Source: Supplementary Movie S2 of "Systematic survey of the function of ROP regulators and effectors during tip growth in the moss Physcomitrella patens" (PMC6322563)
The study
The authors use transient RNAi to silence each gene family of known regulators of ROP (plant Rho-type) GTPases in juvenile moss tissue, and examine how plant size, shape and polarized growth are affected. One family is the ROPGDIs, guanine dissociation inhibitors that remove GDP-bound ROP from the plasma membrane.

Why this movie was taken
To look at actin at the cell cortex when ROPGDIs are silenced. Left, a control-RNAi cell; right, a GDI-RNAi cell (construct targeting the 5'-UTRs of the GDI genes), from 7-day-old plants. Both express Lifeact-mEGFP, a live-cell actin probe, shown in greyscale and imaged near the cortex by variable angle epifluorescence microscopy. This is a walking average of Movie S1: frames 1-4 (4 s of real time) are averaged, then 2-5, and so on, played as 1 s steps. The printed clock runs from 00:00 to 00:57 (read as min:s). Scale bar 2 µm.

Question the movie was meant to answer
How does the cortical actin array behave over time in each cell, and does it differ between control and GDI-RNAi?

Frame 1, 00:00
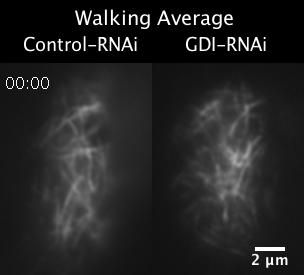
Just beneath the plasma membrane, each moss cell maintains a thin meshwork of actin filaments and bundles, which Lifeact-mEGFP labels by binding F-actin. In moss, tip growth depends on actin, with formins and myosin XI helping to organise filaments and deliver secretory vesicles. ROP GTPases act upstream as membrane switches, active with GTP and inactive with GDP. ROPGDIs extract GDP-bound ROP into the cytosol, allowing it to be recycled to the right membrane domain. Without them, ROP probably accumulates or spreads incorrectly, so the question is whether the cortical actin it may regulate changes in layout or turnover.

At the start, both cells have assembled a cortical array, so silencing GDI has not abolished actin polymerisation. The control cell carries an open network of fairly long strands, many running roughly along the long axis of the imaged patch and crossed by a few transverse ones. The GDI-RNAi cell concentrates its strongest signal in short, angled, intersecting bundles near the middle, with finer, curved filaments fanning out around them. Thicker, brighter strands are probably bundles, though four-second averaging favours persistent filaments and blurs mobile ones. One cell per condition, at one moment, cannot separate a GDI effect from cell-to-cell variation, nor show dynamics.

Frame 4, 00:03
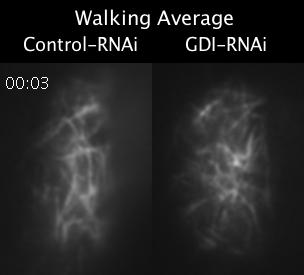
Both cells are already remodelling their cortical actin within three seconds, so silencing GDI has not frozen the array. In the GDI-RNAi cell, the straight strand, about 2 µm long, that linked the central bright junction to the lower node fades away, as does the short strand below that node. Meanwhile, curved filaments on either side of the node become clearer, and one arm of the central V swings more upright while its vertex persists.

The control cell keeps its upper bundle and transverse strand, but reconnects its lower strands into a more continuous frame with a new arch at the base. Its framework therefore seems steadier so far, though this is one brief comparison.

In other plant cells, cortical filaments turn over in seconds through fast elongation and ADF/cofilin severing, while myosin slides and bends them. Similar processes probably act here, but a strand leaving the thin illuminated layer would also seem to vanish, and averaging makes any abrupt loss look gradual.

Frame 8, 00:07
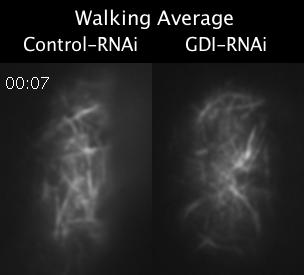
The GDI-RNAi cell is consolidating some actin into bundles while dismantling nearby mesh. The left arm of its central V fades first, by about 00:05; the bright vertex then elongates toward the surviving arm, leaving one slanted bundle by 00:07. Below it, the small loops dissolve into finer, hazier signal, while the right-hand curved filament brightens into a continuous strand through the lower node. Near the top, an arc becomes clearer as its bright left segment dims. Filament zippering, perhaps with myosin-driven sliding, could explain the merging, and severing or depolymerisation the losses, but neither is resolved here.

The control cell keeps its upper bundle, transverse strand and right longitudinal strand, yet its left longitudinal strand breaks up, oblique strands appear below, and the basal arch flattens into a straight crosslink. Both arrays therefore remodel within four seconds, but not equally: the filament pattern keeps a correlation of 0.77 with its state at 00:03 in the control and only 0.60 in the GDI-RNAi cell. These two averages share no raw frames, so neither the changes nor the similarity are carry-over.

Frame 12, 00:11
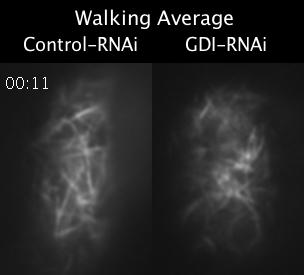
The GDI-RNAi cell now undoes the consolidation seen earlier, so that bundle was a passing state. It stays largely intact until about 00:09; its upper arm then dims, a second prong becomes clear beside it, and its lower end gives way to a short, nearly transverse bar. Unbundling or severing with new growth could explain this, but single filaments are not resolved. The upper arc also breaks down, leaving a short, straight segment, while the lower node gains a crossing strand and brighter patches as its long curved filament dims.

The control cell remodels too: its straight basal crosslink fades by about 00:09 and an oblique strand replaces it, joining the left strand at a sharp corner. Yet its upper bundle, transverse strand and right longitudinal strand persist. Over these four seconds the control keeps more of its long strands, a tentative difference between two cells that may also reflect filaments shifting in depth.

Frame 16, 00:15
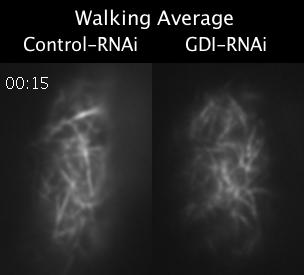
The GDI-RNAi cell is redistributing its cortical actin from a few bright bundles into a finer, wider mesh, so filaments now show where the array had been diffuse. The transverse bar holds until about 00:13, then shortens, leaving the narrow base of a forked bundle by 00:15. The patches above the lower node draw out into slender, roughly longitudinal strands, while the long curved filament to their lower left fades. Toward the top, diffuse signal resolves from about 00:13 into a right-hand strand, a curved central strand and a transverse one. New polymerisation or filaments peeling from bundles could explain this, but so could filaments settling into the illuminated layer.

The control cell extends its upper bundle leftward into one long, nearly straight line and keeps its right longitudinal strand, though the transverse strand dims and the sharp basal corner softens. This again supports longer-lived control strands, still tentatively: its lower array keeps remodelling.

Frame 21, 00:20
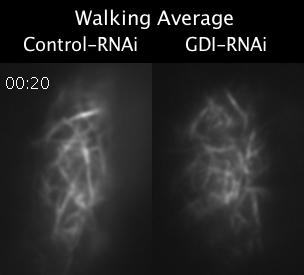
The GDI-RNAi cell breaks up its brightest cortical node and rebuilds actin in the same area within about five seconds. The slanted strands at the lower node blur into a patchy mesh by about 00:17, then resolve into short, roughly parallel longitudinal bars by 00:19-00:20. Above them, faint transverse pieces join into a bowed strand by 00:18-00:19, continuous with a new strand descending on the right, as the forked bundle loses its narrow base. Near the top, the curved central strand fades after 00:17, leaving fine looped filaments. Severing with regrowth, or sliding and rebundling, could each explain this. Yet the upper-right strand sharpens by 00:16 and remains at 00:20, so not every strand in this cell is short-lived.

The control cell preserves its upper bundle, now visible for 20 s, and its right longitudinal strand. It still remodels around them, strengthening an oblique strand at upper left and gathering basal actin into a compact bright knot. The gap between the cells is the widest so far: over these five seconds the control pattern keeps a correlation of 0.84 with itself, the GDI-RNAi pattern 0.50. The contrast therefore probably lies in how fast the whole array rearranges as well as in how many long strands persist, still from one cell each.

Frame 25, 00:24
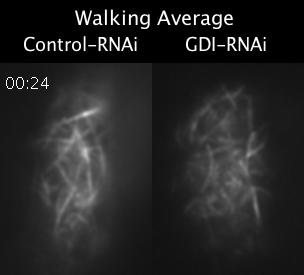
The GDI-RNAi cell again takes apart its densest cortical actin, while keeping several strands along its right side. The parallel bars at the lower node fade into hazy mesh by 00:22-00:23, leaving only a small patch at 00:24. The bowed transverse strand dims as a longitudinal strand extends downward from near its left end, becoming a continuous curve by 00:23. The upper-right strand, which I noted as longer-lived, loses its middle from 00:22: a shrinking upper stub is left, crossed by a short new strand, while an upright strand appears above its former lower end. Severing at the kink with new growth fits this, but part of the strand may have swung or left the illuminated layer. The forked right-hand strands and the lower-right strand persist.

The control cell keeps its upper bundle, right longitudinal strand and lower-left oblique strand, whereas its basal knot opens into a hook joining the right strand. Both cells thus combine persistent strands with labile mesh, and the difference still looks like one of degree.

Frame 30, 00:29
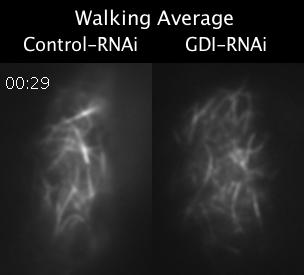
The GDI-RNAi cell gathers actin into a new dense junction while rebuilding a site it had just cleared. A small spot beside the base of the right-hand fork brightens from 00:25 and widens into a triangular cluster by 00:28-00:29, as the fork's thick stem dims and the transverse strands above fade. At the lower node, the leftover patch resolves into short, parallel longitudinal bars by 00:27, much like those at 00:19-00:20, and a longer strand extends below them. This recurrence suggests a local site of nucleation or anchorage, though filaments re-entering the illuminated layer could look similar. The left curved strand and lower-right strand persist.

The control cell keeps its upper bundle, now for 29 s, and thickens the upper part of its right longitudinal strand, probably by bundling. Around these, it loses inner oblique strands and the basal hook, while forming a basal arch. Both cells therefore still renew labile mesh around persistent strands, leaving the difference one of degree.

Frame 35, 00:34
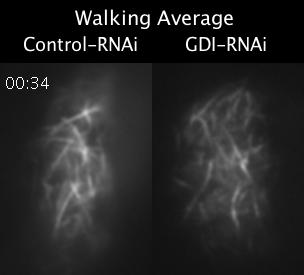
The GDI-RNAi cell converts its compact junction into longer, aligned strands, so the dense cluster lasted only a few seconds. The triangular cluster loosens from 00:31, and by 00:33 a straight, slanted strand runs up and left from the small bright spot that remains. From 00:31-00:32 another strand descends from the lower end of the upper-left bundle, making a hooked bend and reaching toward the junction by 00:34. Filament growth with bundling could produce this, as could sliding of existing filaments. At the lower node, the parallel bars give way to one long, bright strand. The left strand loses its upper end as its lower part becomes clearer, and the lower-right strand dims.

The control cell retains its upper bundle, now for 34 s and crossed by a short branch, but the thick upper part of its right longitudinal strand dims, leaving a clear gap above a lower segment that stays in place. The basal arch dissolves into haze while a nearby junction brightens. Even with these losses the control array changes less: its pattern keeps a correlation of 0.85 across these five seconds, against 0.64 in the GDI-RNAi cell. The new long strands show that rapid remodelling there still yields bundles.

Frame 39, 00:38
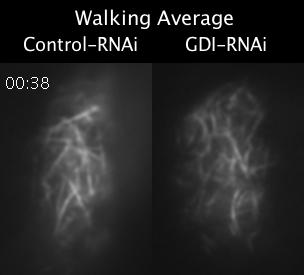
The GDI-RNAi cell rewires its cortical actin around one retained strand. The slanted strand noted at 00:33 survives, but the bright spot at its lower end dims and draws out. The hooked strand beside it loses its lower part by 00:36, and the remaining hook curves down and to the left; by 00:37 a short transverse link joins it to the slanted strand's upper end. On the right, a long oblique strand emerges from 00:36 and converges on the junction, while the lower-left curved strand and the upper-left bundle fade. Severing with regrowth could explain this, as could filaments swinging onto new partners; the averages do not resolve which.

The control cell keeps its upper bundle, now for 38 s, and its lower-left oblique strand. The thick right longitudinal strand dims further at its upper part as a transverse strand crosses it by 00:37, and a second basal oblique strand forms an inverted V. Both cells thus exchange connections around retained strands, though the control's upper bundle remains the longest-lived.

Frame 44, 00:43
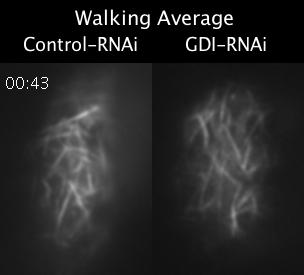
The GDI-RNAi cell replaces a fuzzy central mesh with long, aligned actin. The transverse link and the lower part of the hook fade by 00:40, and the mesh beside the junction thins by 00:41. At 00:42 a long oblique strand appears, roughly parallel to the slanted strand; it runs from below the upper-left bundle toward the lower node and seems to join it by 00:43. It becomes visible along most of its length at once, so sliding or settling into the illuminated layer is as plausible as growth from one end, although fast elongation could look the same in these averages. The upper-left bundle brightens again, and the slanted strand, now about 10 s old, begins to dim.

The control cell keeps its upper bundle, now for 43 s, and its basal inverted V, while losing the bundle's short branch and gaining a strand fanning out beneath it. Silencing GDI therefore still leaves this cell able to build long strands, but none has matched the control bundle's persistence.

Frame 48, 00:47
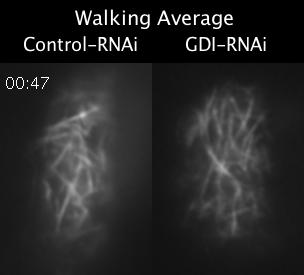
The GDI-RNAi cell reinforces one new strand while dispersing the actin around it. The long oblique strand I noted at 00:43 brightens, most where it crosses the lower-left curved strand, and by 00:45 forms a continuous path from the upper-left bundle to the lower node. That path is brief: the upper-left bundle turns diffuse and separates by 00:47, as the link to the node fades. The thickening probably reflects bundling, and the lost ends severing or movement out of the illuminated layer. The slanted strand, after about 12 s, gives way with its junction to finer curved strands, while several roughly longitudinal strands become clear toward the top. At the node, a transverse strand replaces the small loop.

The control cell keeps its upper bundle, now for 47 s, although a bright spot forms along it as its right end dims. Its basal inverted V becomes an X as a strand joins from the upper left, and the right arm kinks. Both cells still rewire, but the GDI-RNAi array does so faster: across these four seconds its pattern keeps a correlation of 0.60 with itself, against 0.85 in the control, which also retains the longer-lived bundle.

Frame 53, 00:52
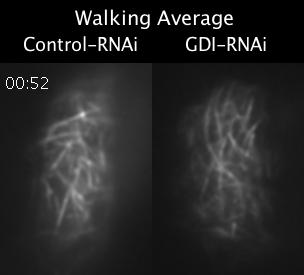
The GDI-RNAi cell disperses the bundle it had just reinforced, but keeps its crossing point as a hub. The oblique strand dims from about 00:49, and its downward-bent lower end fades by 00:51-00:52, leaving a thinner, straighter segment. Several fine strands still converge at the crossing, and a long left-hand strand now curves down into it as the diffuse upper-left signal fades. On the right, an angled strand sharpens by 00:51-00:52, while the lower mesh turns hazy and the node shrinks to a small V. Unbundling with severing could explain the thinning, and growth or sliding the new link; loss from the illuminated layer remains possible for the lower mesh.

The control cell keeps its upper bundle, now for 52 s, though it bows and its right end frays. The bright spot stays in place, so it may mark a filament crossing or anchorage. Below, the X's upper-right link thins near the crossing without disappearing, and its kinked right arm fades by about 00:49 as a short, bright segment builds beside the crossing, probably by local bundling; the lower-left arm persists. The control bundle's longevity still stands out, but both cells also retain local features amid rapid turnover.

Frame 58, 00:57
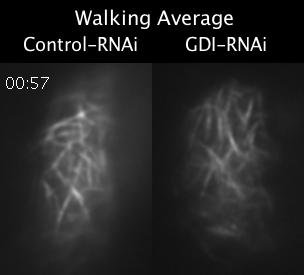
The GDI-RNAi cell loses connections at its crossing hub while a neighbouring strand strengthens, still building bundles at the movie's end. The long left-hand strand loses its connection to the hub by about 00:55-00:56, leaving a separate upper strand and a short lower segment. Meanwhile, the oblique strand to the hub's right brightens and by 00:57 joins a longitudinal strand above it, while a link back to the dimming hub sharpens. Severing with bundling or end-to-end sliding fits this, but neither is resolved, nor is any passage of actin from one to the other. The lower mesh fades to haze, and the lower node flattens into a faint transverse patch.

The control cell keeps its upper bundle to the end, about 57 s, with the bright spot still in place. Beneath it, curved strands close into a loop, and the short right arm of the basal X, already present at 00:52, thickens by 00:55 into the brightest strand in the lower array.

Silencing GDI in this cell therefore leaves actin assembly and bundling intact, but its array rearranges faster. Across the movie, the pattern falls to half similarity in about 6 s, against about 30 s in the control. One cell each cannot attribute this to GDI loss; turnover measured across many cells could.

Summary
Moss cells keep a thin actin array beneath the plasma membrane. In Arabidopsis epidermal cells, single cortical filaments elongate at 1.6-1.8 µm/s and live about 15-20 s before severing dismantles them (PMC13280191), while myosin bends filaments. ROP is thought to act upstream, and GDI recycles its GDP-bound form. Both cells carried an array at 00:00 and were remodelling it by 00:03, the GDI-RNAi cell faster throughout. The control cell kept one upper bundle to the end, although it bowed and frayed from about 00:52. A lower-left strand also recurred in place while the mesh around it changed; the thick upper part of the right-hand strand dimmed from about 00:31, its lower segment lasting longer. The GDI-RNAi cell began with short, intersecting bundles around a central junction. It merged and split them by 00:11, spread finer mesh by 00:15, and built a dense cluster by 00:29 that loosened from 00:31. Longer aligned strands followed by 00:43, then a crossing hub that dimmed as a neighbouring strand strengthened by 00:57. Individual assembly and severing events were not resolved.

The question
Both arrays are dynamic, so GDI silencing did not abolish or freeze cortical actin, but the GDI-RNAi array rearranges clearly faster. After 4 s, the control pattern keeps an average correlation of 0.84 with itself and the GDI-RNAi pattern 0.63; after 10 s, 0.68 and 0.36. Half similarity comes at about 30 s in the control and 6 s in the GDI-RNAi cell. Of the strand positions at any moment, about half stay occupied for the next 20 s in the control, but under a fifth in the GDI-RNAi cell. The gap holds without the control's upper bundle, in both halves of the movie and in the unaveraged frames, whose legend states that GDI knockdown increases actin dynamics. Some GDI-RNAi strands still lasted 10-20 s, so this is a shift in rate. The measure cannot separate turnover from sliding or movement out of the illuminated layer, and one cell each cannot attribute it to GDI loss. Misplaced ROP driving its actin effectors is a plausible cause; no ROP reporter tests it here.

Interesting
First, control actin returns to fixed places: the apex of the basal V stays within about 0.3 µm at 00:29, 00:43 and 00:57. This may mark a membrane anchor or filament crossing. I am moderately sure of the position, unsure of the cause. Co-imaging formins or membrane and endoplasmic reticulum markers would test it.

Second, the GDI-RNAi lower node repeatedly rebuilt bars (00:19-00:20, 00:27) and a long strand (00:34) before fading. It could be a nucleation site, but chance re-entry into the illuminated layer is plausible; confidence is low. Unaveraged, faster imaging with a formin marker, and spatial statistics across cells, would help.

Third, GDI-RNAi strands became more aligned with the long axis of the imaged patch, from nearly random at the start to clearly biased by about 00:44, easing slightly by the end, while the control's weak bias hardly changed. The change is fairly clear; it could reflect slow reorganisation of ROP-regulated assembly, or a tilt or focus shift. Longer movies with a membrane reference, a ROP reporter and RNAi-resistant GDI rescue would distinguish these.

